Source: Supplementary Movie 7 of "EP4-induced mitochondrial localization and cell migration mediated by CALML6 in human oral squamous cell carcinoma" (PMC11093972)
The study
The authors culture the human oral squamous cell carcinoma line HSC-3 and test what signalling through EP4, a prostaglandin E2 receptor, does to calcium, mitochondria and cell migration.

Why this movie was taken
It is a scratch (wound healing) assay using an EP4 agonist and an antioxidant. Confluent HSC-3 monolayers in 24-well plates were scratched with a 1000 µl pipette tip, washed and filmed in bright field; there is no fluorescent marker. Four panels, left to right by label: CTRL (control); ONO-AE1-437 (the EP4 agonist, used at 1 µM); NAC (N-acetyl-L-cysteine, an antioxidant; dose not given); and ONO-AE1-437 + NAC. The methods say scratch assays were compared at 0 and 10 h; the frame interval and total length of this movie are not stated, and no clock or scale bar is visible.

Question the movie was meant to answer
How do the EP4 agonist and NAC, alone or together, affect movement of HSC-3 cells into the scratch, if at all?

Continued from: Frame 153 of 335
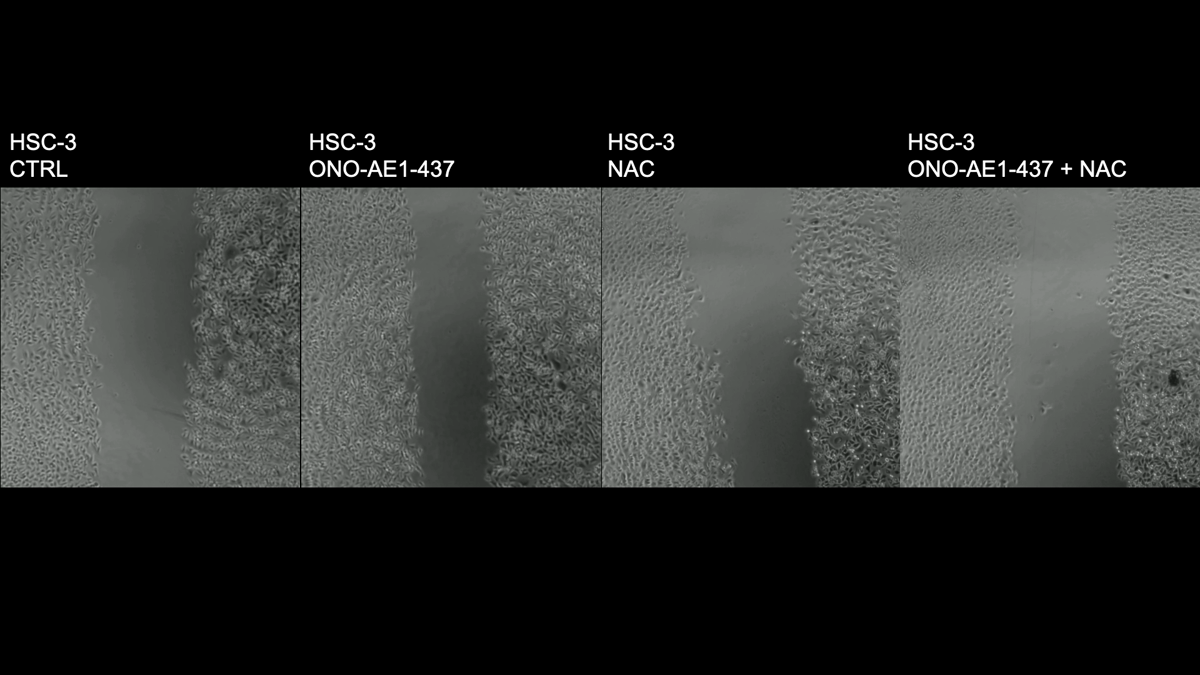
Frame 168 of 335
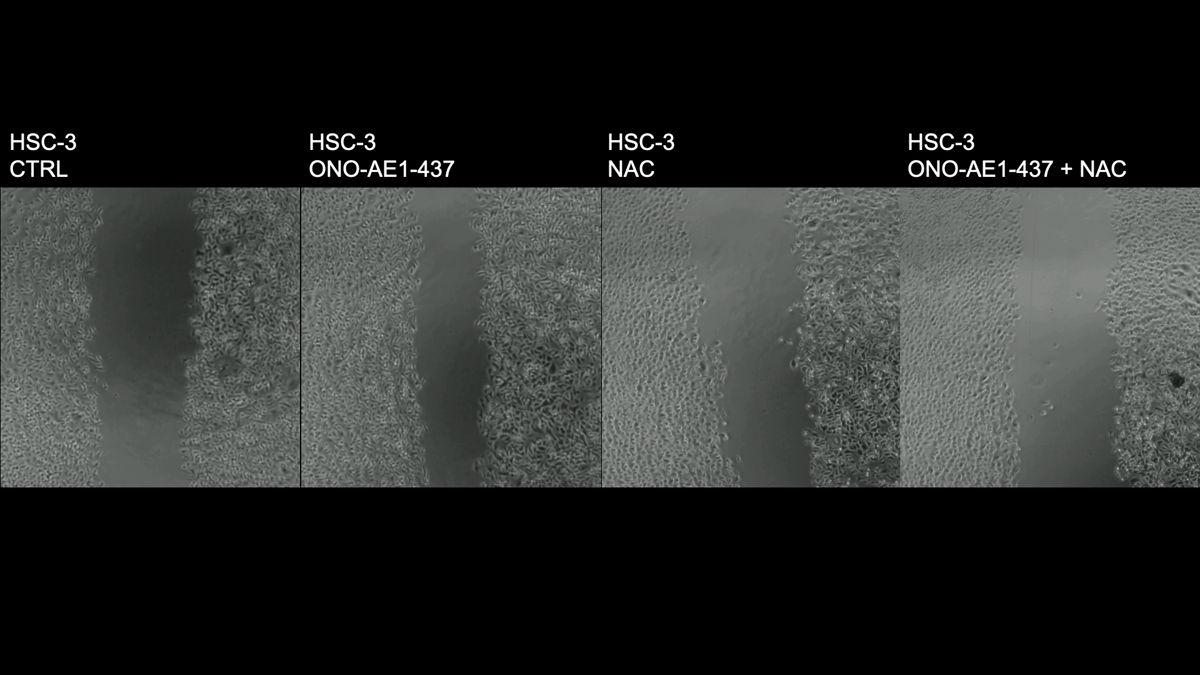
HSC-3 control cells are now pushing their front forward by small groups rather than as an even edge. In the one new image, shallow notches along one margin fill in by up to about a cell width, and several elongated edge cells slant into the gap. One cell moves about its own width farther and now looks only thinly connected to those behind, perhaps a leader stretching its junctions. A small body in the gap holds its position, so this is cell movement; the darker shading exaggerates the cells' outlines, so the apparent increase in elongation behind the edge is less certain.

The agonist sheets remain ahead, with both fronts gaining most of a cell width on average, roughly twice control's average. Control makes one of its larger gains so far, but the agonist's lead still widens.

NAC alone advances about as far as control, while the combined culture creeps in less. The combined gap stays much wider than the agonist's, still consistent with NAC blunting EP4.

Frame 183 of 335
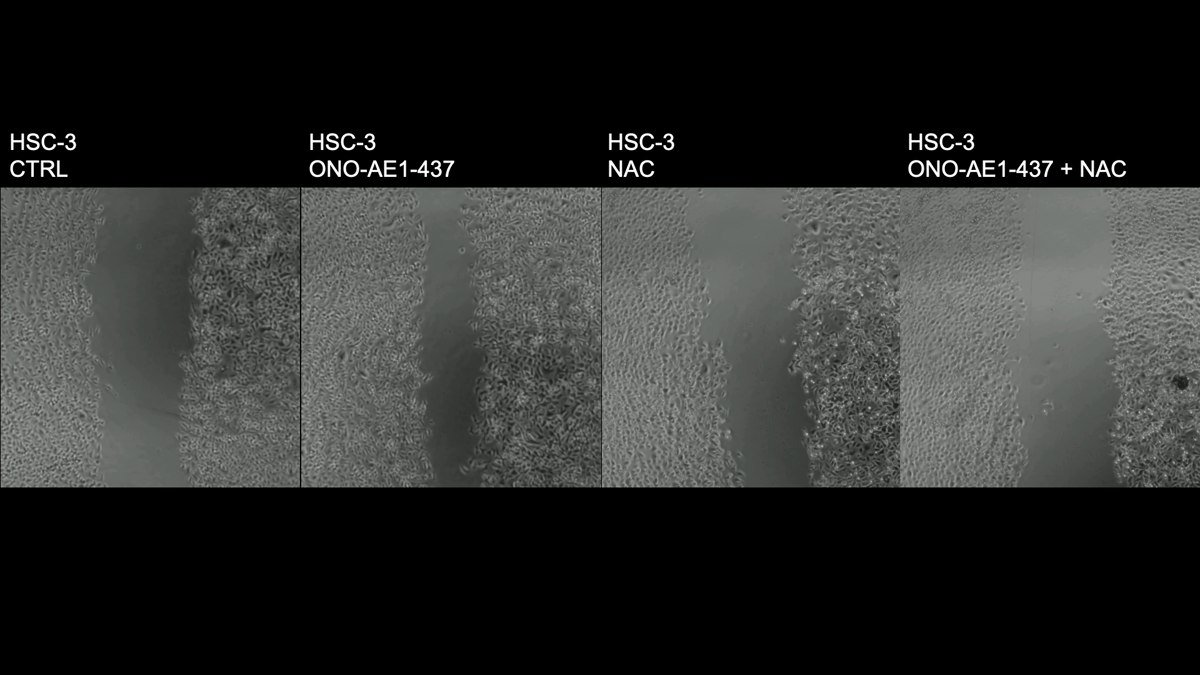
HSC-3 cells under the EP4 agonist extend their lead, now by sending small groups and single cells ahead of the sheet. In the one new image both agonist fronts move inward, and along one margin a few cells project by a cell width or more, leaving the front more ragged. Such local surges suggest that some edge cells polarise and grip better than their neighbours, and EP4 may favour this, although control cells do it too.

In the control, the slanting cells at the margin move about a cell width farther and string out, the foremost with little visible contact behind it. This supports a leader straining or breaking its junctions. The rest of that front barely advances, and a small body in the gap stays put.

NAC alone and the combined culture creep in only slightly, so the combined gap still resembles control more than agonist, again consistent with NAC blunting EP4. One NAC sheet shows more small bright bodies, from rounding cells or changed shading.

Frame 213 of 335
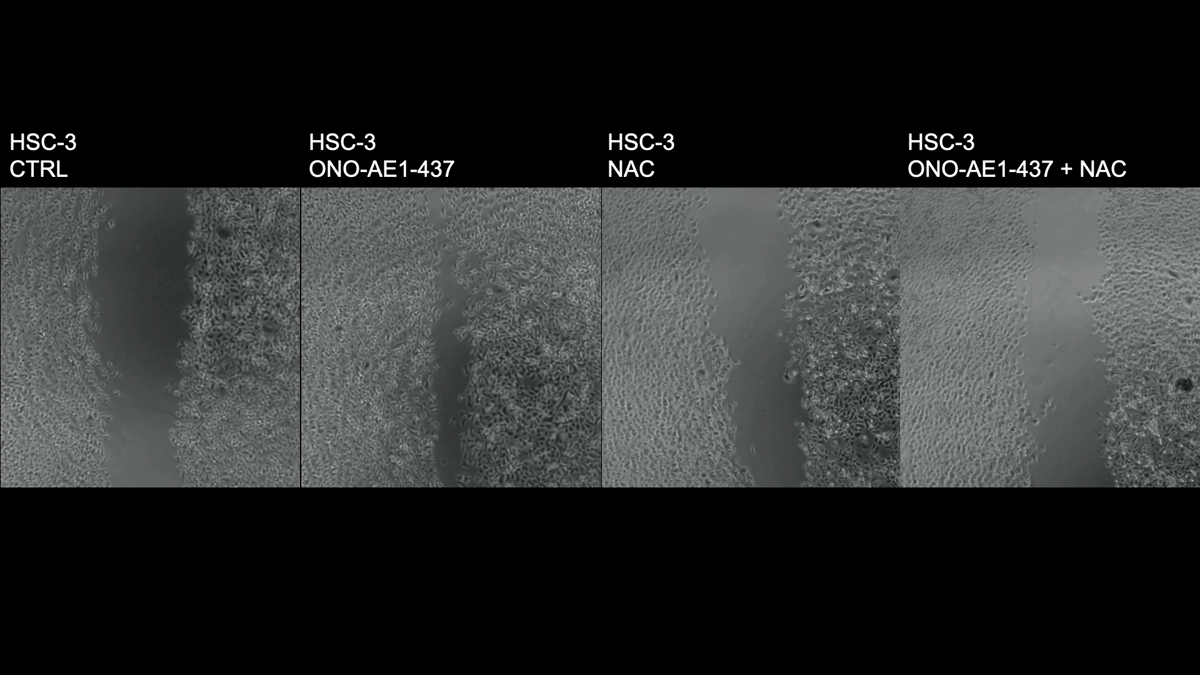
HSC-3 sheets under the EP4 agonist keep closing fastest: over two new images both fronts move in, leaving a gap only a few cells wide or less near one end. Contact is not clear yet. The control gap narrows by only about 15% over the same interval, so the lead widens, strengthening the case that EP4 activation speeds collective migration. Edge cells probably crawl more persistently while followers keep the sheet intact, but calcium, mitochondria and oxidants remain unseen.

With NAC alone, both margins advance steadily as elongated cells and loose groups reach forward, and part of this gap now looks narrower than the control's. A bright body ahead of the sheet stays put, so this is migration. NAC therefore does not suppress basal motility here, making its apparent blunting of the agonist harder to explain as general toxicity.

The combined culture begins to speed up. Both its fronts advance along their length in each new image and a few cells protrude, so this gap narrows by about a quarter, more than with control or NAC alone. It remains far behind the agonist, but NAC no longer holds these cells to the control pace.

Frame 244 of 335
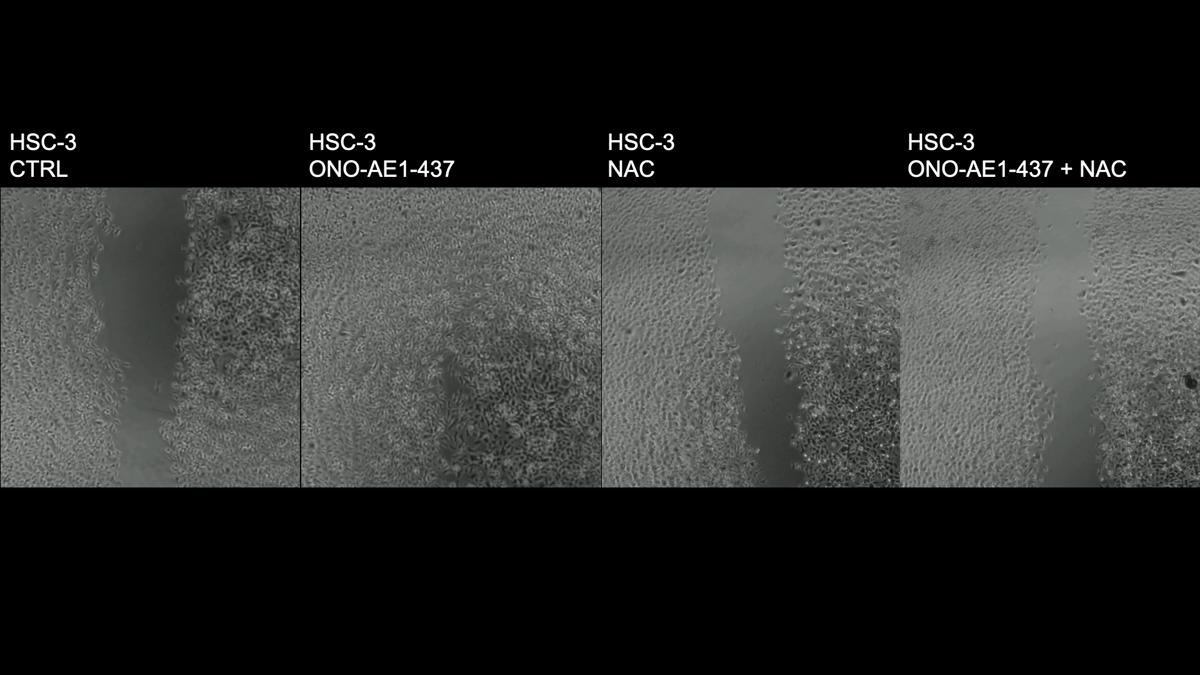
HSC-3 sheets under the EP4 agonist now meet across most of the wound. Over two new images closure spreads from the end that was narrowest, and by the second only a narrow, broken slit remains. Where the fronts have joined, cells form a nearly continuous layer with little visible seam. In other epithelia, colliding edges stop protruding and build cadherin junctions, which probably happens here too but cannot be seen.

Control cells still face a wide gap. At one margin a cell moves steadily farther from its sheet, while on the opposite side the strung-out group gains about a cell width and neighbours fill in behind it. That group keeps followers close, so my reading of a leader breaking away was probably too strong.

The combined culture keeps its faster pace and narrows by about a third, against about a quarter with NAC alone and a sixth in control; all three stay clearly open. The agonist's lead is now well beyond margin raggedness. Its delay with NAC fits an EP4 effect that partly needs oxidants, though NAC's other thiol actions and well-to-well variation remain possible.

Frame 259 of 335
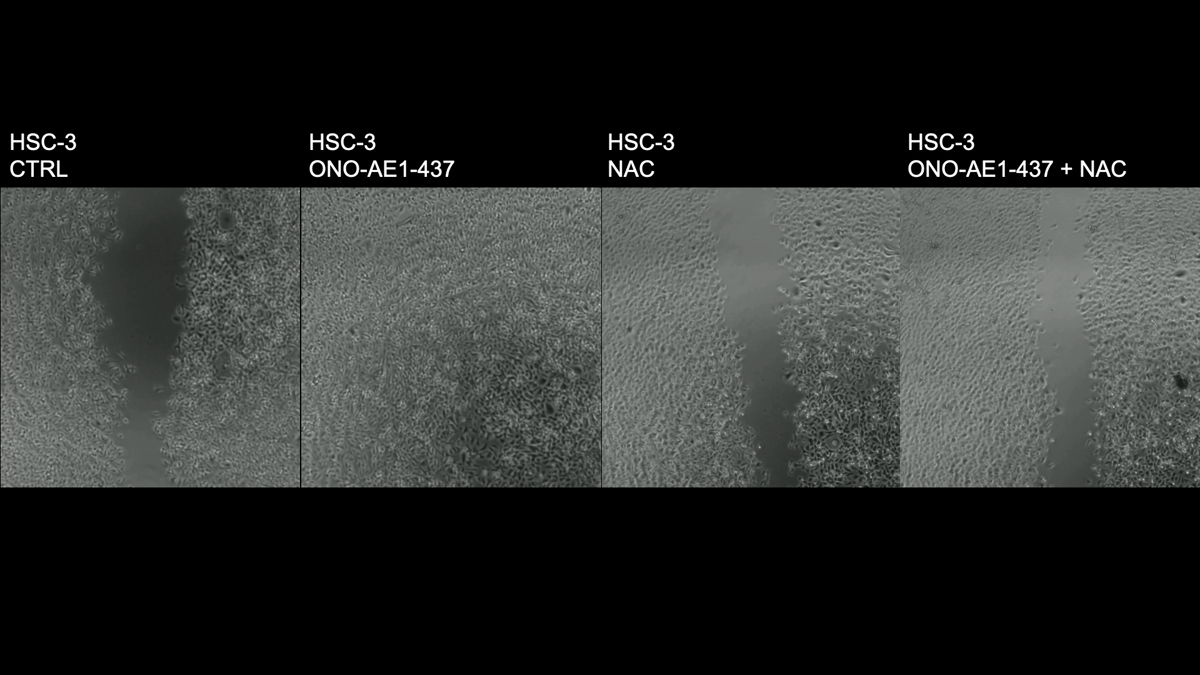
HSC-3 sheets under the EP4 agonist finish closing the wound: in the one new image, the remaining slit fills and cells run continuously across it. A darker zone persists, but it now contains cells, so it is shading rather than open gap. From here this culture can no longer report migration speed.

The control front advances unevenly. Near one end a group of cells advances by a cell width or more, while farther along the same margin, over a stretch only a couple of cells long, the edge falls back by about a cell width and deepens an existing notch. A small body in the gap stays put, so this is not drift. Cells there probably lost grip or were pulled back by contractile neighbours, but the front around the notch holds or moves forward. The lone cell ahead of the opposite sheet turns without advancing, so its outward movement was not sustained.

The combined culture again narrows most among the open wounds, by about a fifth, against about 15% in control and NAC alone. It is still open long after the agonist alone would have closed, consistent with NAC delaying EP4-driven closure.

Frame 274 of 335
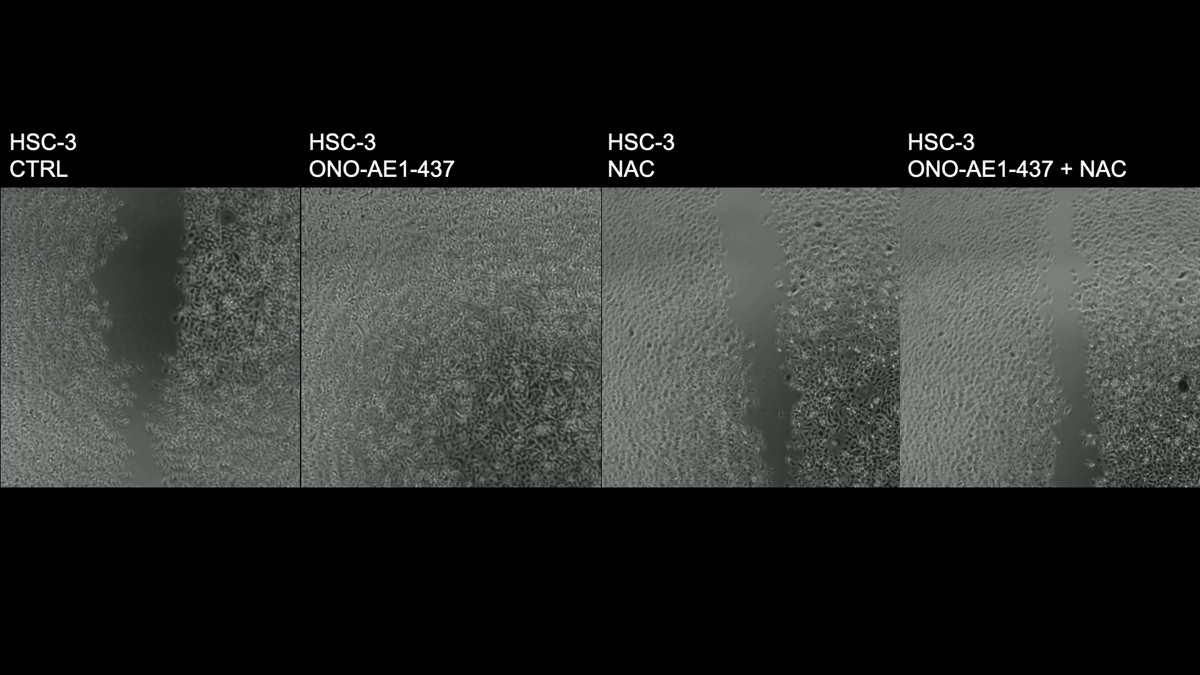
HSC-3 cells given both the EP4 agonist and NAC now make their largest single advance so far, again in one step between held images. One front moves inward by one to two cell widths along much of its length, taking in a cell that had been lying ahead of it, while the opposite front gains somewhat less. A speck in the gap stays put, so this is migration, not drift. Farther along, a few bright, rounded cells protrude with open space behind them, suggesting weak attachment rather than strong leadership.

This gap narrows by about two fifths, against about a quarter with NAC alone and a fifth in control, and is now the narrowest of the three still open, although it began slightly wider than control's. The step continues a speed-up already under way. NAC more likely slows the agonist's effect than abolishes it, perhaps because scavenging is incomplete or NAC is depleted over time.

Control cells also advance, nearly bridging one narrow stretch, and NAC alone moves inward. The closed agonist sheet stays continuous.

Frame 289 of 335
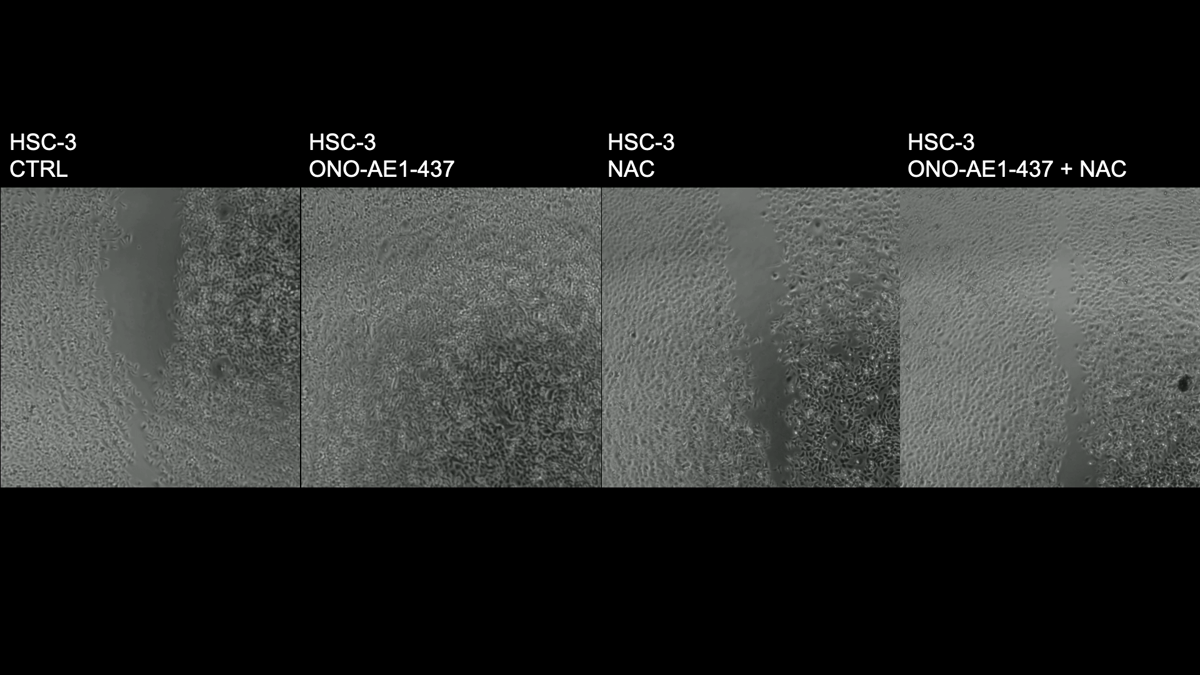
HSC-3 cells given the agonist plus NAC keep up their advance. In the one new image both fronts come closer along most of the wound, so the open area falls by roughly half and is nearly filled at one end. Another large gain makes it likelier that NAC delays EP4-driven migration rather than blocking it. NAC alone also narrows, by about a quarter, with edge cells reaching well into one stretch, so part of the combined gain may be basal migration.

Control closure is very uneven. The fronts almost meet where they were already close, leaving a thin slit beyond, while the widest stretch gains a cell width at most and its notch remains. A small body there stays put, ruling out drift. Edge cells in the narrow stretch probably crawl from both sides with better traction. Control now has the largest open area of the three, but in its narrow stretch it is as close to joining as the NAC cultures. The agonist sheet stays closed.

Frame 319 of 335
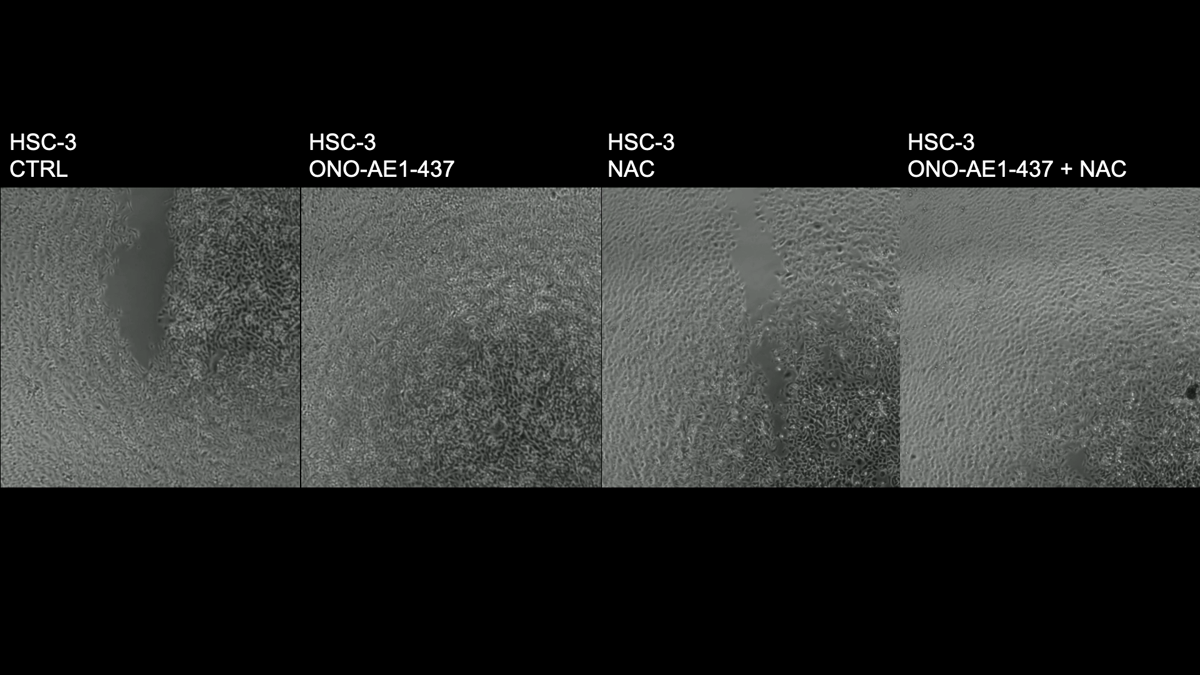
HSC-3 sheets given the EP4 agonist plus NAC now close nearly all their wound. Most of the remaining gap fills by the first of two new images, and by the second only a small pocket remains at one end. This culture closes well after the agonist alone but ahead of control and NAC alone, which supports partial or delayed blunting of EP4-driven migration and argues against a lasting block. Incomplete scavenging or an oxidant-independent EP4 branch could explain it.

Control fronts join along the narrow stretch, turning the wound into a blunt-ended pocket whose tip advances as cells meet from both sides, like a closing zipper. The wide stretch narrows only modestly. Small cell-poor patches behind one front also shrink, so these cells are still filling space inside their sheet.

With NAC alone, cells now bridge the middle, separating an open pocket from a thin, broken slit. Basal migration clearly continues, so a toxic effect of NAC remains unlikely. The agonist sheet stays closed.

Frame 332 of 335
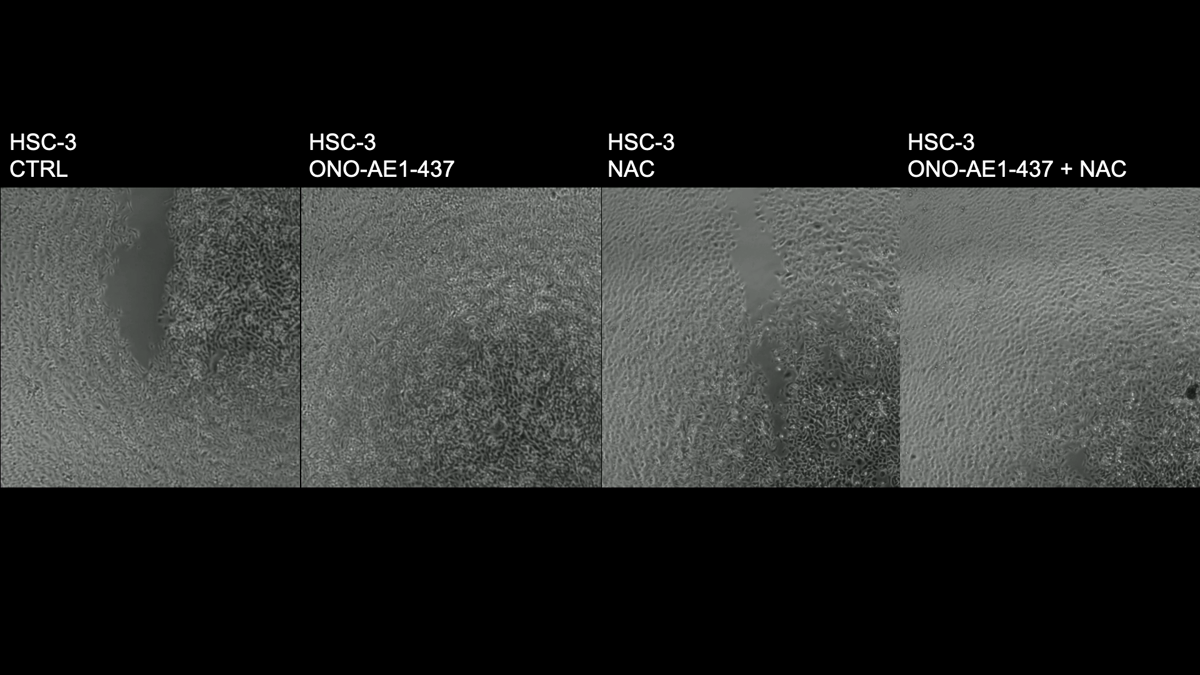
The HSC-3 sheets show no visible movement over this interval: every margin, remaining pocket and loose body stays in place in all four cultures. This is most likely the last recorded image being held, so it does not mean that migration has stopped or that the open fronts have stalled.

The movie therefore ends with the agonist sheet continuous, the combined culture closed except for a small pocket, and control and NAC alone still open. The order supports EP4 activation speeding collective migration and NAC delaying that effect without abolishing it. NAC alone leaves no more open wound than control, so a general loss of motility is a poor explanation for the delay. An oxidant step downstream of EP4 fits, but oxidants, calcium and mitochondria were not seen, and NAC has other thiol effects. Proliferation could also have helped fill the gaps, and one field per condition cannot exclude well-to-well variation.

